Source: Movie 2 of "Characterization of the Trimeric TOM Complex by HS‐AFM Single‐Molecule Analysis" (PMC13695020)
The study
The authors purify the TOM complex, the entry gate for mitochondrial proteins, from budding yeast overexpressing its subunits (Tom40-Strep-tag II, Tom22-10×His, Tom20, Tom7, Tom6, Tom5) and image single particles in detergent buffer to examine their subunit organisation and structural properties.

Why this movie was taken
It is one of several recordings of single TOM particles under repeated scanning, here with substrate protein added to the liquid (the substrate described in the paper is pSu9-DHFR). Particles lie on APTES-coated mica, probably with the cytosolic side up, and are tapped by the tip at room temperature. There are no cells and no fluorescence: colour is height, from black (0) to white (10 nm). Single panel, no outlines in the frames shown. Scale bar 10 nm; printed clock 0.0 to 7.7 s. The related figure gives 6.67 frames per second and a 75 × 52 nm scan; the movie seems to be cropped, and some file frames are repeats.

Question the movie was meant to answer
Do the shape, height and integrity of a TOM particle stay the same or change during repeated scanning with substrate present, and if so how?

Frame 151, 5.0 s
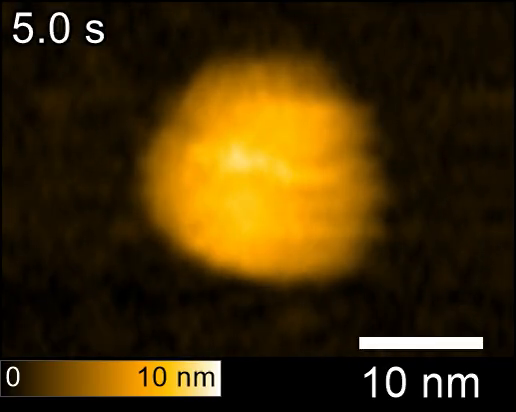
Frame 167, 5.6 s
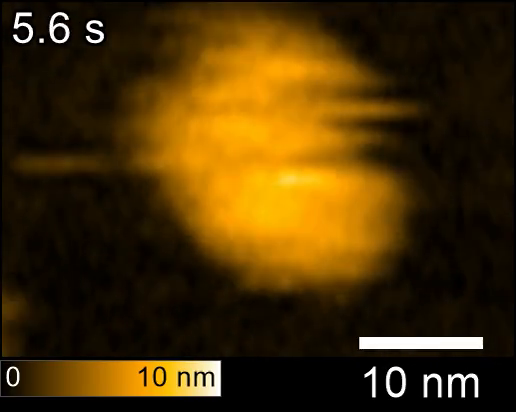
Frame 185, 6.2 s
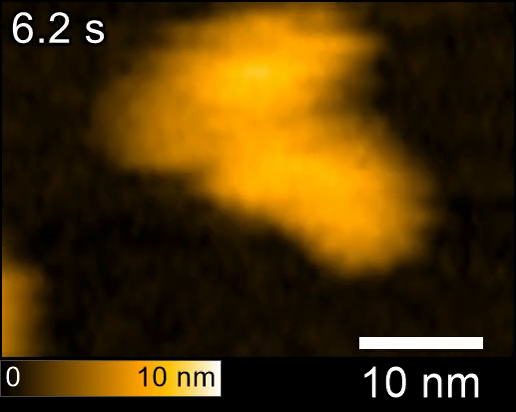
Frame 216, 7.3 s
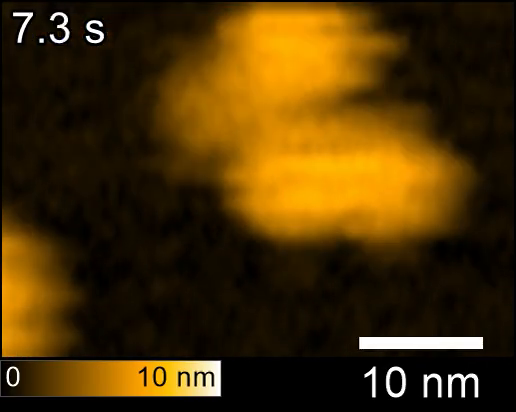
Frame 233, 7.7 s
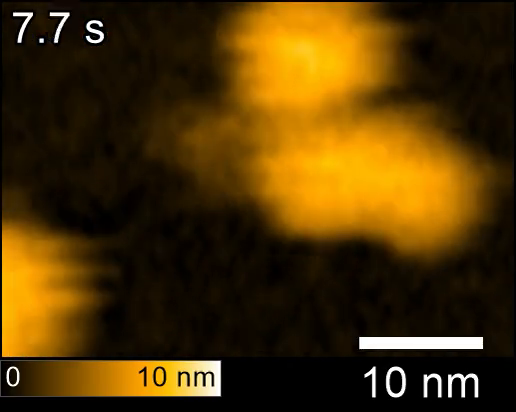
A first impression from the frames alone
One lobe swings roughly 9 nm aside on a narrow neck and comes back within about a second. Seen: the lobe stands tall at 6.4 s, is a low smear at 6.7 s, is compact and displaced at 6.8 s with a lower neck to the other lobe, smears again at 7.1 s and is back in contact at about 7 nm height by 7.3 s. Inference: return to nearly the same partner with recovered height suggests a flexible link, or repeated detachment and re-sticking, and not irreversible dissociation. A TOM module tethered this way, perhaps through Tom22, could be an intermediate of oligomer exchange. Alternatives are weak rebinding on mica and temporal averaging of successive scans, which would produce half-height smears and a false neck.

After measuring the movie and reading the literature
A loosened TOM lobe moves aside and returns
In one particle, once, a lobe of a mitochondrial import complex opened by the scanning tip moved about 8-9 nm sideways for roughly 0.3-0.5 seconds and came back, and the dim smears around this event are probably mostly neighbouring scans blended together in the movie.

First, the limits. This is one excursion in one particle. The decisive tests - raw uncropped scans, distances in many opened particles, Tom22-altered complexes - could not be run, and no figure image could be opened.

TOM is the entry gate for proteins into mitochondria. Here the scanning tip gradually opens one particle, and after about 5.6 s its lobes can be told apart. The first reader saw one lobe fade, swing aside on a narrow neck and come back within a second.

The excursion is real, but its picture is blended. The file contains 52 scans, each repeated four or five times. Background noise is shared between neighbouring scans (0.53, 0.20, 0.00 at lags of one to three), while Movies 1, 3, 4 and 5 show almost none. The clearest streaks grow over three scans near 1:2:3 and then vanish; some weaker ones do not. A 1:2:3 window predicts 0.57 and 0.21.

With that window undone, the lobe is 7.1-8.0 nm tall in scans 44-49. Its offset goes from -3.8 nm at 6.60 s to -12.7, -11.2, -10.3, and back to -4.4 nm at 7.20 s. All four kernels tried keep an excursion of about 8-9 nm; only the forward ones make it abrupt, while backward and centred ones make it gradual. The 1:2:3 forward kernel fits best. Most of the half-height smears at 6.7 and 7.1 s are therefore probably two positions blended.

Some measurements go against a simple hop of one intact lobe. Its apparent volume falls by about 30% while displaced, and a faint ghost stays behind. The upper border cuts the lobe, which may explain the loss but also leaves room for exchange with an unseen particle.

The neck proves little. It is 3.4-5.4 nm high during the excursion and 4.2-5.7 nm just after; two unlinked 7 nm balls 1-3 nm apart give 3.0-5.8 nm with a 2-4 nm tip. A link is neither shown nor excluded.

In Movie 1, without substrate or such averaging, lobes part partly and close, with valleys of 0.49-0.68 of lobe height, not bare mica. That is a relative of this event, not a repeat.

The authors describe opening and dissociation in this movie, call reassociation rare, propose a loosely held third unit and warn against a physiological reading. The return is a detail that I did not find in their text. Most likely a loosened lobe slides or detaches and makes contact again; cause, tether and exchange intermediate are untested.

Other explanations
1. Flexible tether (Tom22 or shared detergent/lipid), about 20%. For: the x-offset after (-4.4 nm) is close to that before (-3.8 nm), and the distance stayed at or below about 16 nm in this event. Against: one return in under 0.5 s needs no tether; the neck is not diagnostic. The needed tests (distance distribution over many opened particles, Tom22-altered or cross-linked lobes, uncropped raw scans) cannot be run here.
2. Averaging alone: rejected for the excursion (all 4 kernels keep it), favoured for most of the low smears. With backward or centred weights part of the gradual motion would be real.
3. Exchange with an unseen particle beyond the border, about 15%. For: cut by the border, volume dip, faint ghost. Against: only one tall upper lobe per deconvolved scan, similar height.
4. Substrate passing by, about 3%. Against: substrate-like objects look smaller and dimmer by eye, while this lobe is 7-8 nm tall.
5. Drift or scanner jump: rejected, the body and the lower-left particle do not jump with it.

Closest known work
Nearest opened: PMC13695020 (source): same movie; reports opening, dissociation and rare reassociation. Left as new: one measured excursion and return, and the temporal blending of this movie.
PMC9359980 (passages opened): HS-AFM of Photozipper shows repeated dimer formation and dissociation on mica with measured lifetimes; same kind of reversible contact, different light-regulated protein.
PMC7496922 (abstract opening only): scanning can disrupt single-bond streptavidin-biotin binding; supports a tip effect.
PMC12648644 (abstract opening only): simulations show large Tom22 helix motions in the TOM core complex; a lead, not a tether between separated lobes.
PMC7592071 (abstract opening only): molecules changing during one HS-AFM frame hamper the image; methodological.
Araiso 2019 is cited by the source for earlier HS-AFM of TOM trimers; not opened.

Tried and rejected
Drift or scanner jump. Video compression as cause of the noise correlation (Movies 1, 3, 4, 5 show almost none). Box, centred and backward averaging (worse fit, a check, but not formally excluded; some weak transients do not follow 1:2:3). Neck as proof of a tether. The Movie 1 automatic episode count as evidence (neighbours not excluded). The ramp means forward-looking weights or averaged frames played in reverse; I could not tell which and claim neither. Deconvolved scan 52 (10.6 nm) is unreliable because the window runs past the end.

